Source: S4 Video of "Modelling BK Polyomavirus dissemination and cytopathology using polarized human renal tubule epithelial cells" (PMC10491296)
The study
The authors grow primary human renal proximal tubule epithelial cells (RPTECs), infect them with BK polyomavirus (BKPyV, Dunlop strain), and examine how the virus enters and leaves the cells and what infection does to the cell layer.

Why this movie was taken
It is part of the live imaging of single cells in infected layers. Because of focus-distance limits, the cells were grown as confluent monolayers in fibronectin-coated chamberslides, not on permeable inserts. They were infected at MOI 1 and imaged at 4 days post-infection, at 37°C, with a 20x objective and 2x tube lens. Left panel: oblique contrast. Right panel: the same field in fluorescence, with CellMask (orange) staining membranes and CellTox (green) staining nuclei of cells whose plasma membrane is permeabilized; overlap of the two colours can look yellow. One image every 10 min; the printed clock runs from 00:00 to 00:50 (hours:minutes). Scale bar 10 µm.

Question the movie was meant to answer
What happens over time to individual cells in an infected monolayer, and to the layer around them?

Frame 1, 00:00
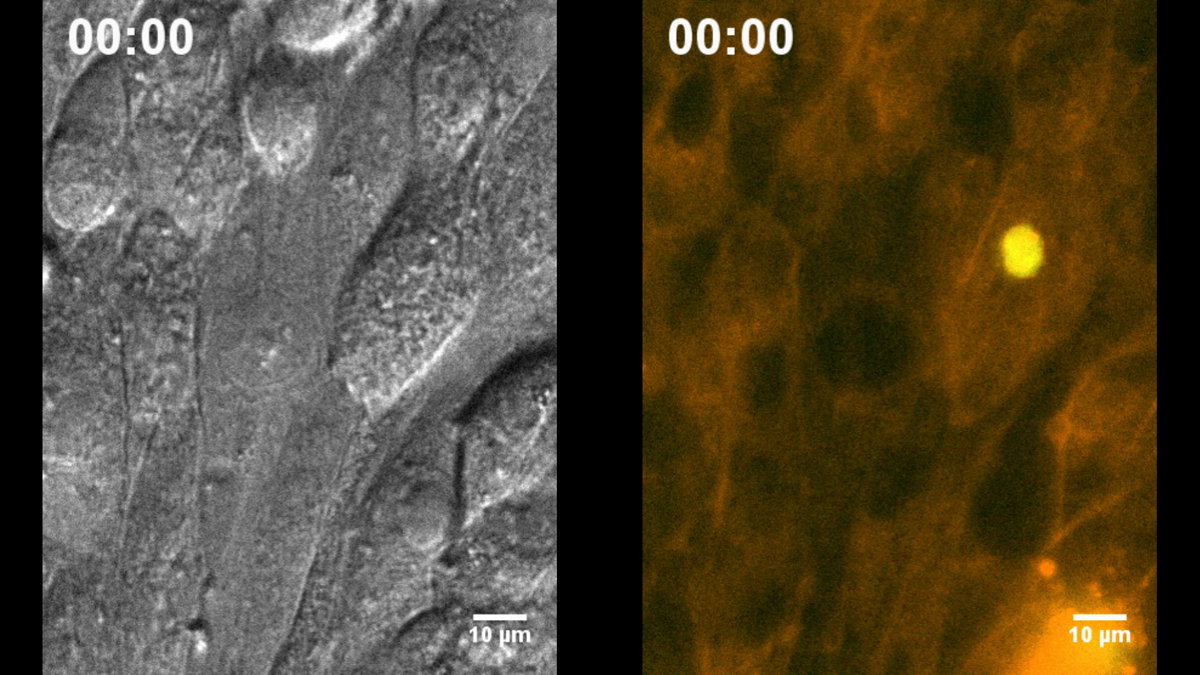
These are human renal proximal tubule epithelial cells, which in the kidney form a tight, polarized sheet that reabsorbs filtrate. Here they form a confluent layer on fibronectin four days after BK polyomavirus infection. BKPyV is known to replicate and assemble in the nucleus, often enlarging it, and progeny can leave when the host cell lyses, though a non-lytic route has also been shown in cultured cells of this type (PMC4554916). The experiment asks when individual cells lose membrane integrity, and whether their neighbours hold the layer together. CellMask marks membranes; CellTox reaches DNA only once the plasma membrane leaks.

The layer is still largely continuous, but its cells are in different states. Most nuclei exclude both dyes and appear as dark ovals, so those cells still have intact membranes, including the broad, flat, smooth central cell, whose nucleus is about 17 µm across. Two places already carry CellTox, so at least two cells were permeabilized before filming began. One is a compact nucleus, about 8 by 10 µm, which suggests condensation. It lies over a granular, raised cell and may belong to it, although a faint, CellTox-free oval in that cell could be the cell's own nucleus, which would make the bright one the remains of another cell. The second is a mass near the lower edge, intensely stained by CellMask with CellTox beneath, probably a dead, rounded cell out of focus. No marker here identifies infection, so which cells carry virus remains unknown.

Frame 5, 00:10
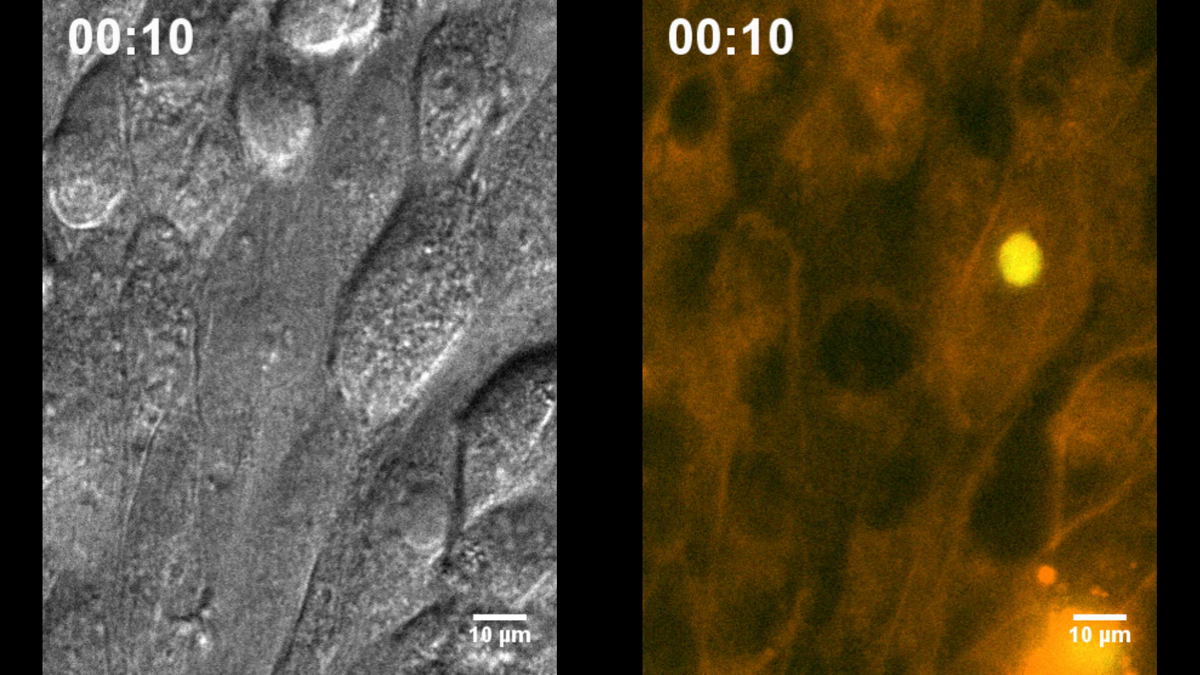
No additional cell visibly loses membrane integrity in these ten minutes: CellTox still marks only the compact nucleus and the mass near the lower edge, and the other nuclei, including that of the broad central cell, still exclude it. The central nucleus has a crisper edge, but a slight focus change explains that better than swelling, since its size is about the same.

The compact permeabilized nucleus keeps its bright, smooth oval shape, without visible fragmentation or dispersal of its DNA. Loss of the membrane barrier is therefore not followed here by rapid nuclear breakdown. The granular cell beneath it stays raised and keeps its CellMask-stained border against its neighbours, but it is not still: it slides nearly 2 µm along its long axis and the nucleus shifts with it, while cells on the far side of the central cell barely move. So this is motion within the sheet rather than drift of the whole field. If the nucleus belongs to that cell, a dead cell is being carried by the layer; alternatively, a living, moving cell is carrying another cell's remains. No gap opens around it, and the neighbours have not visibly squeezed it out.

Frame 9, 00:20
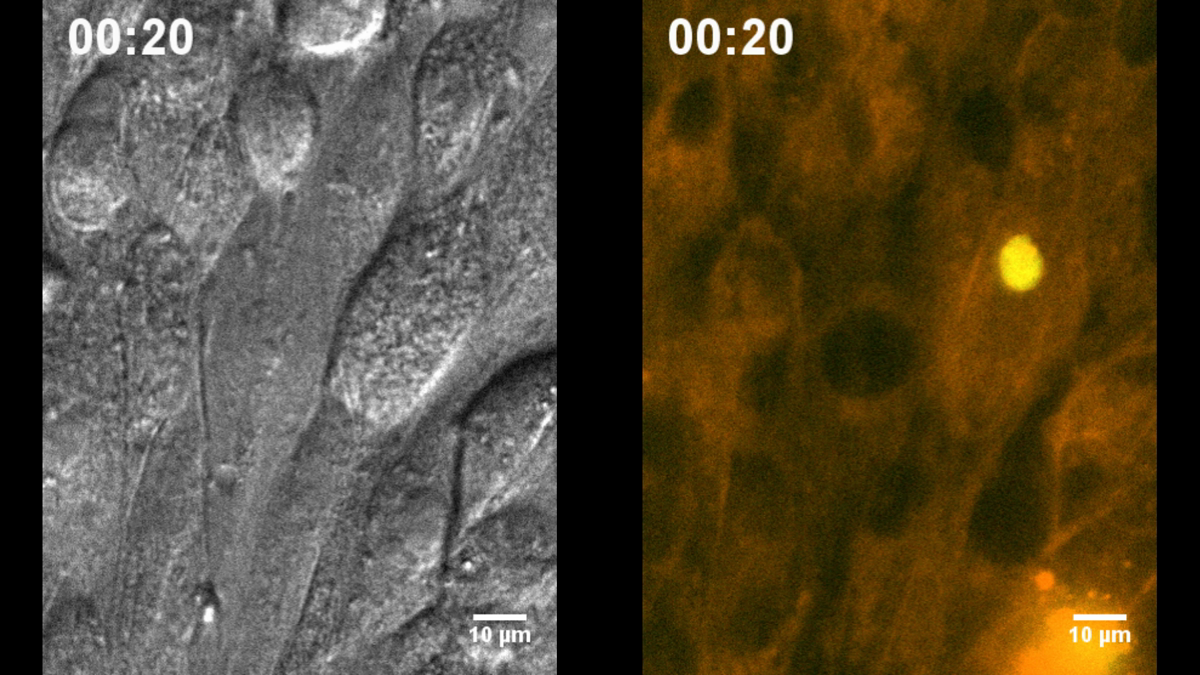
The layer stays closed for another ten minutes: CellTox still marks only the compact nucleus and the mass near the lower edge, so no further cell has visibly lost its membrane barrier. The compact nucleus remains unfragmented. The granular cell beneath it keeps its raised outline and its granules as it slides a further 1.5 µm, and the nucleus now lags, moving only about half as far. That slight slip weakens the idea that the two belong to one cell, though a nucleus can also shift inside a moving cell.

The living neighbours are changing shape around the broad central cell. That cell meets its left-hand neighbour along a sharper, slightly more angular border. The rounded cell above it has stretched about 2 µm toward it, its lower end drawn into a point with short strands, possibly adhesions or retraction fibres. Nearby nuclei on the left hardly move, so drift does not explain this; the stretching may mean that the two cells are pulling on each other. A modest focus shift could still account for the sharper borders. The central cell's nucleus still excludes CellTox and has shifted only about 1 µm, so the cell is spread and sealed, with no extrusion or gap evident.

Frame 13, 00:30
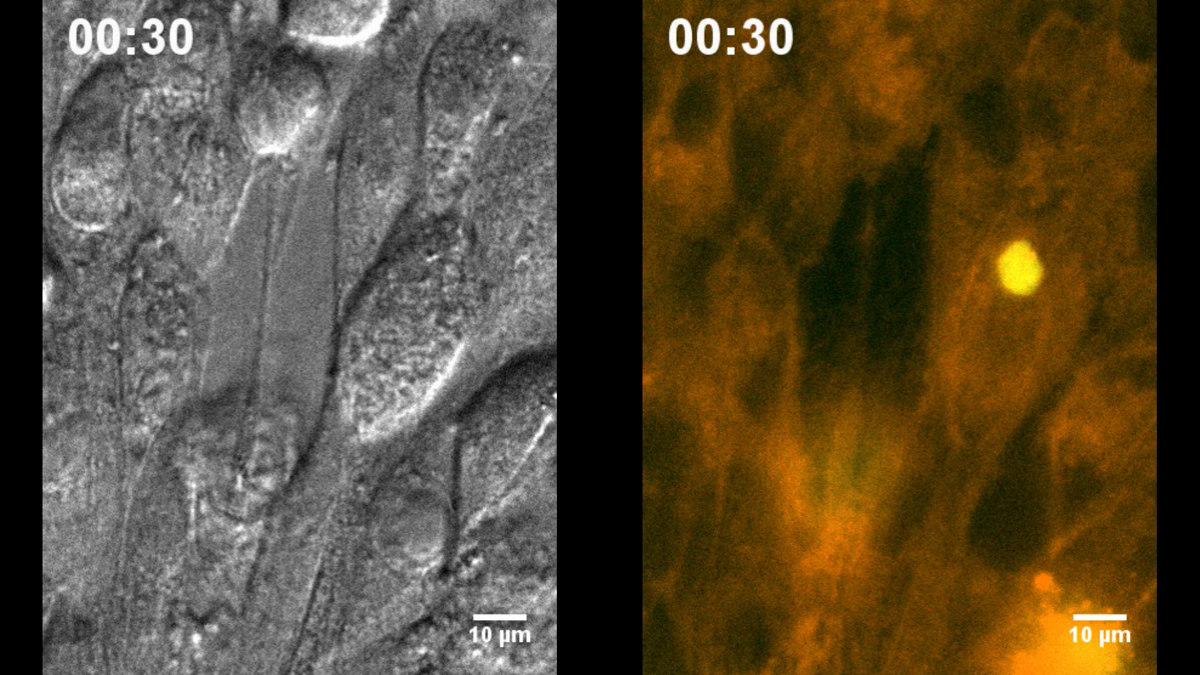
The broad central cell has lost its hold on the layer, collapsed and begun to leak, all within ten minutes. It leaves a gap roughly 45 µm long and 20 µm wide, nearly empty of CellMask and crossed by thin strands, probably retraction fibres. Its body is crumpled toward its lower end, where CellMask is now much brighter, as expected when a spread cell folds and thickens, and perhaps also when dye reaches inner membranes. So fast a recoil suggests that adhesions to fibronectin and neighbours failed under tension; active contraction or sudden lysis could also contribute.

CellTox has entered the heap. It forms a single round spot about 16 µm across, matching the nucleus that was dye-free at 00:20, but lying about 24 µm farther down. The nucleus was therefore dragged with the recoiling body, without visible shrinkage. It is far dimmer than the compact nucleus and blurred, so the cell has probably lifted out of the focal plane. Detachment and leakage both fall inside this one interval, so which came first is unresolved.

The neighbours have not filled the gap. The rounded cell above has snapped back about 5 µm after being drawn out toward the central cell, which supports release of a mechanical pull between them.

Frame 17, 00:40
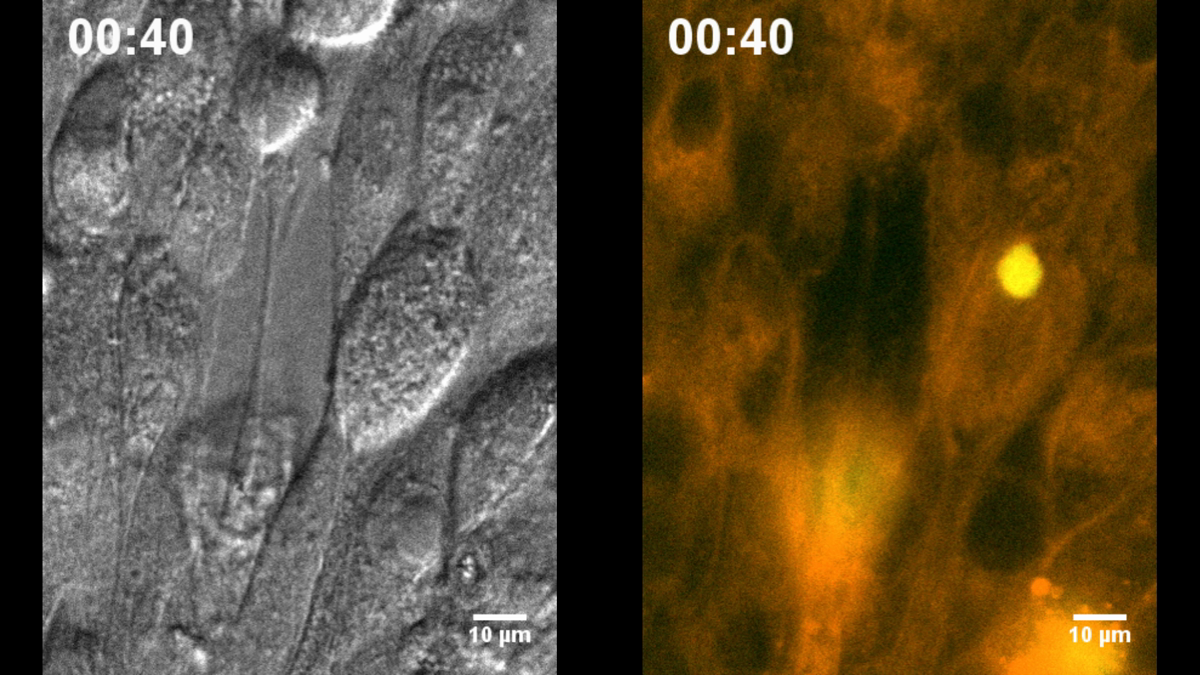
The collapsed cell is losing its membrane barrier fast, while its neighbours begin to reclaim the bared substrate. CellTox over its nucleus has more than doubled in ten minutes and keeps its round outline of about 16 µm, so more dye is reaching DNA through a leaky membrane while the nucleus has not visibly condensed or burst. CellMask brightens across the heap too, perhaps because it reaches internal membranes, though folding and thickening could also raise it; the lower tail brightens in CellMask without gaining CellTox, so the nuclear signal is not just overlap. The nucleus looks soft-edged because the heap lies out of focus. The recoil is over: the nucleus creeps only 2–3 µm farther from the gap. Permeabilization thus builds up after the collapse, although its start lies in the earlier interval.

The left-hand neighbour has pushed a rounded, granular lobe about 2–3 µm into the upper gap, and a thin sheet has advanced by roughly 6 µm from the upper corner below the rounded cell. This is probably spreading by lamellipodia along free fibronectin; kidney epithelial cells are known to extend them beneath a dying neighbour (PMC7810754). Thin strands still cross the remaining opening. The granular cell keeps sliding, and the compact CellTox-positive nucleus over it remains.

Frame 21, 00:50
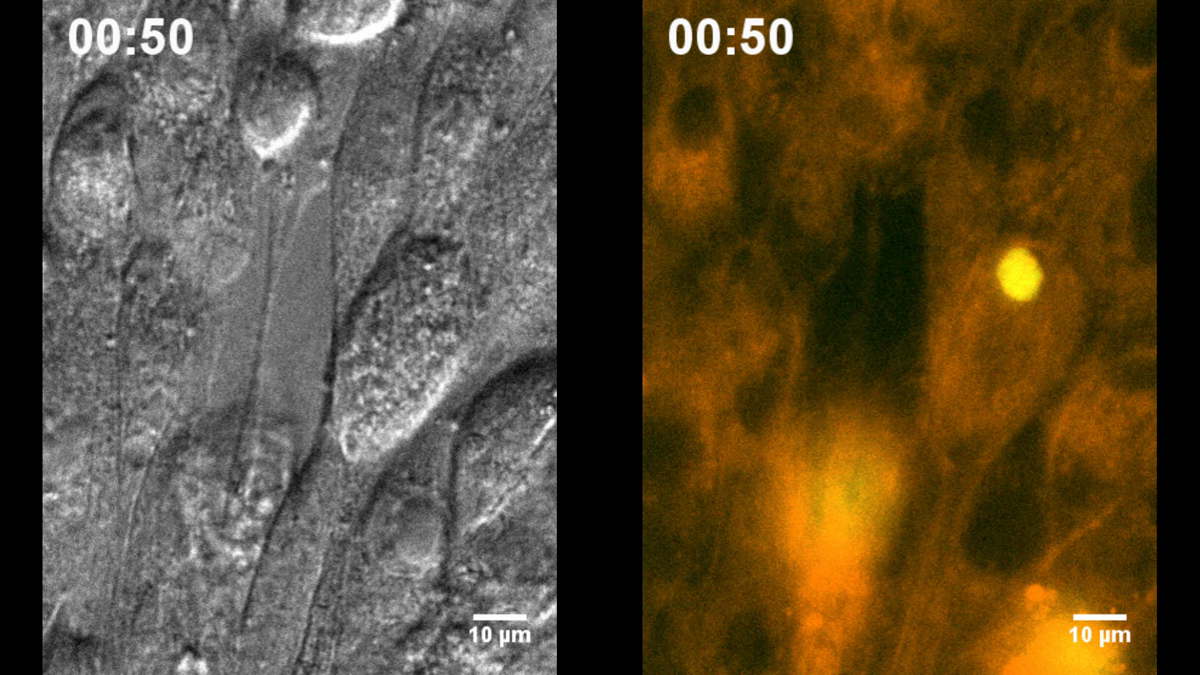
The collapsed cell is now permeabilized, and its staining is levelling off. CellTox over the nucleus rises only about a tenth in this interval, after more than doubling in the one before, so dye entry is probably nearing its limit about 20 minutes after the collapse was first seen. The nucleus remains round, about 16 µm wide and blurred, so it has neither condensed like the compact one nor visibly dispersed its DNA. Its soft edge reflects a heap still lifted out of focus, not an intact barrier. CellMask brightens further through the lower tail, where a few small rounded, stained bodies show, perhaps blebs or vesicles.

The left-hand neighbour edges about 2 µm farther over the bared fibronectin, and the thin sheet at the upper end advances by a few micrometres, while the right-hand border stays straight. Repair is slow compared with the collapse: most of the opening remains, and strands still cross it.

The granular cell has drawn in its upper end and its tip has slid on by nearly 2 µm, so the compact CellTox-positive nucleus now sits near its trailing end. A cell that keeps moving and does not fill with CellMask, as the collapsed one did, is more likely alive and carrying another cell's dead nucleus. Without an infection marker, neither death can be tied directly to virus.

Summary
Renal tubule cells stay sealed as a sheet through adhesions to their neighbours and to the matrix, so one failing cell can expose the substrate. From 00:00 to 00:20 this layer was largely continuous. A compact nucleus and a rounded mass at the lower edge were CellTox-positive from the start, while the broad central cell was flat and its nucleus, about 17 µm wide, excluded dye. The rounded cell above was drawn about 2 µm toward it by 00:20. Between 00:20 and 00:30 the central cell lost its hold and recoiled into a heap, carrying its nucleus about 24 µm and leaving a gap about 45 µm long crossed by thin strands. The rounded cell snapped back about 5 µm. Such speed suggests release of stored tension after adhesion failure, although contraction or lysis could contribute. CellTox was already in the displaced nucleus at 00:30, more than doubled by 00:40 and nearly levelled off by 00:50, while the nucleus stayed round and did not condense. From 00:40 the left-hand neighbour pushed a lobe, and a thin sheet from the upper end advanced, into the gap. Most of it remained open at 00:50, so repair had begun but was much slower than the collapse.

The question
The movie answers this in part. One central cell went from flat and dye-excluding (00:00–00:20) to collapsed, probably lifted and starting to leak (00:30), then to strongly permeabilized (00:40–00:50). The layer around it did not unravel, and it began covering the gap from the left and upper sides (00:40–00:50). The compact, already permeabilized nucleus remained within or on the layer throughout. The order of detachment and leakage is unresolved, because both began between 00:20 and 00:30. With no infection marker or virus readout here, the movie cannot show that BKPyV caused this collapse or that virus was released. The study's wider-field movies of polarized layers give context: permeabilized cells accumulate strongly in the infected layer after about 65 hours but stay few in the mock layer, so infection raises the number of such deaths without identifying any one. Final shedding and full closure are not seen.

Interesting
First, collapse and leakage fell within one interval, and CellTox then climbed for another 10–20 minutes. In the study's companion movie of an extruding cell, faint CellTox appears while the cell is still in place and the cell is compressed afterwards, so leakage may come first there. Whether this cell detached first is open. Confidence is high for the CellTox rise and low for the order. Faster confocal stacks with an adhesion reporter and a second permeability dye, followed by large T antigen staining, would test this.

Second, the granular cell slid about 8 µm over 50 minutes while the compact CellTox-positive nucleus moved about 4.5 µm. Cells at the upper left hardly moved, so field drift does not explain it. A faint CellTox-free oval moves with the cell and may be its own nucleus, so it is probably alive and carrying another cell's dead nucleus; a shrinking corpse pulled by neighbours is not excluded. Confidence is moderate. Z-stacks with a live nuclear dye and a mitochondrial potential dye would separate these.

Third, closure was lopsided: the left-hand neighbour and the upper margin advanced while the right-hand border stayed straight. Neighbours may differ in motility, perhaps through infection state, or the strands may guide spreading. Confidence is moderate for the asymmetry and low for its cause. Laser ablation of single cells in infected and mock layers, with actin imaging, an Arp2/3 inhibitor and subsequent infection staining, would test it.

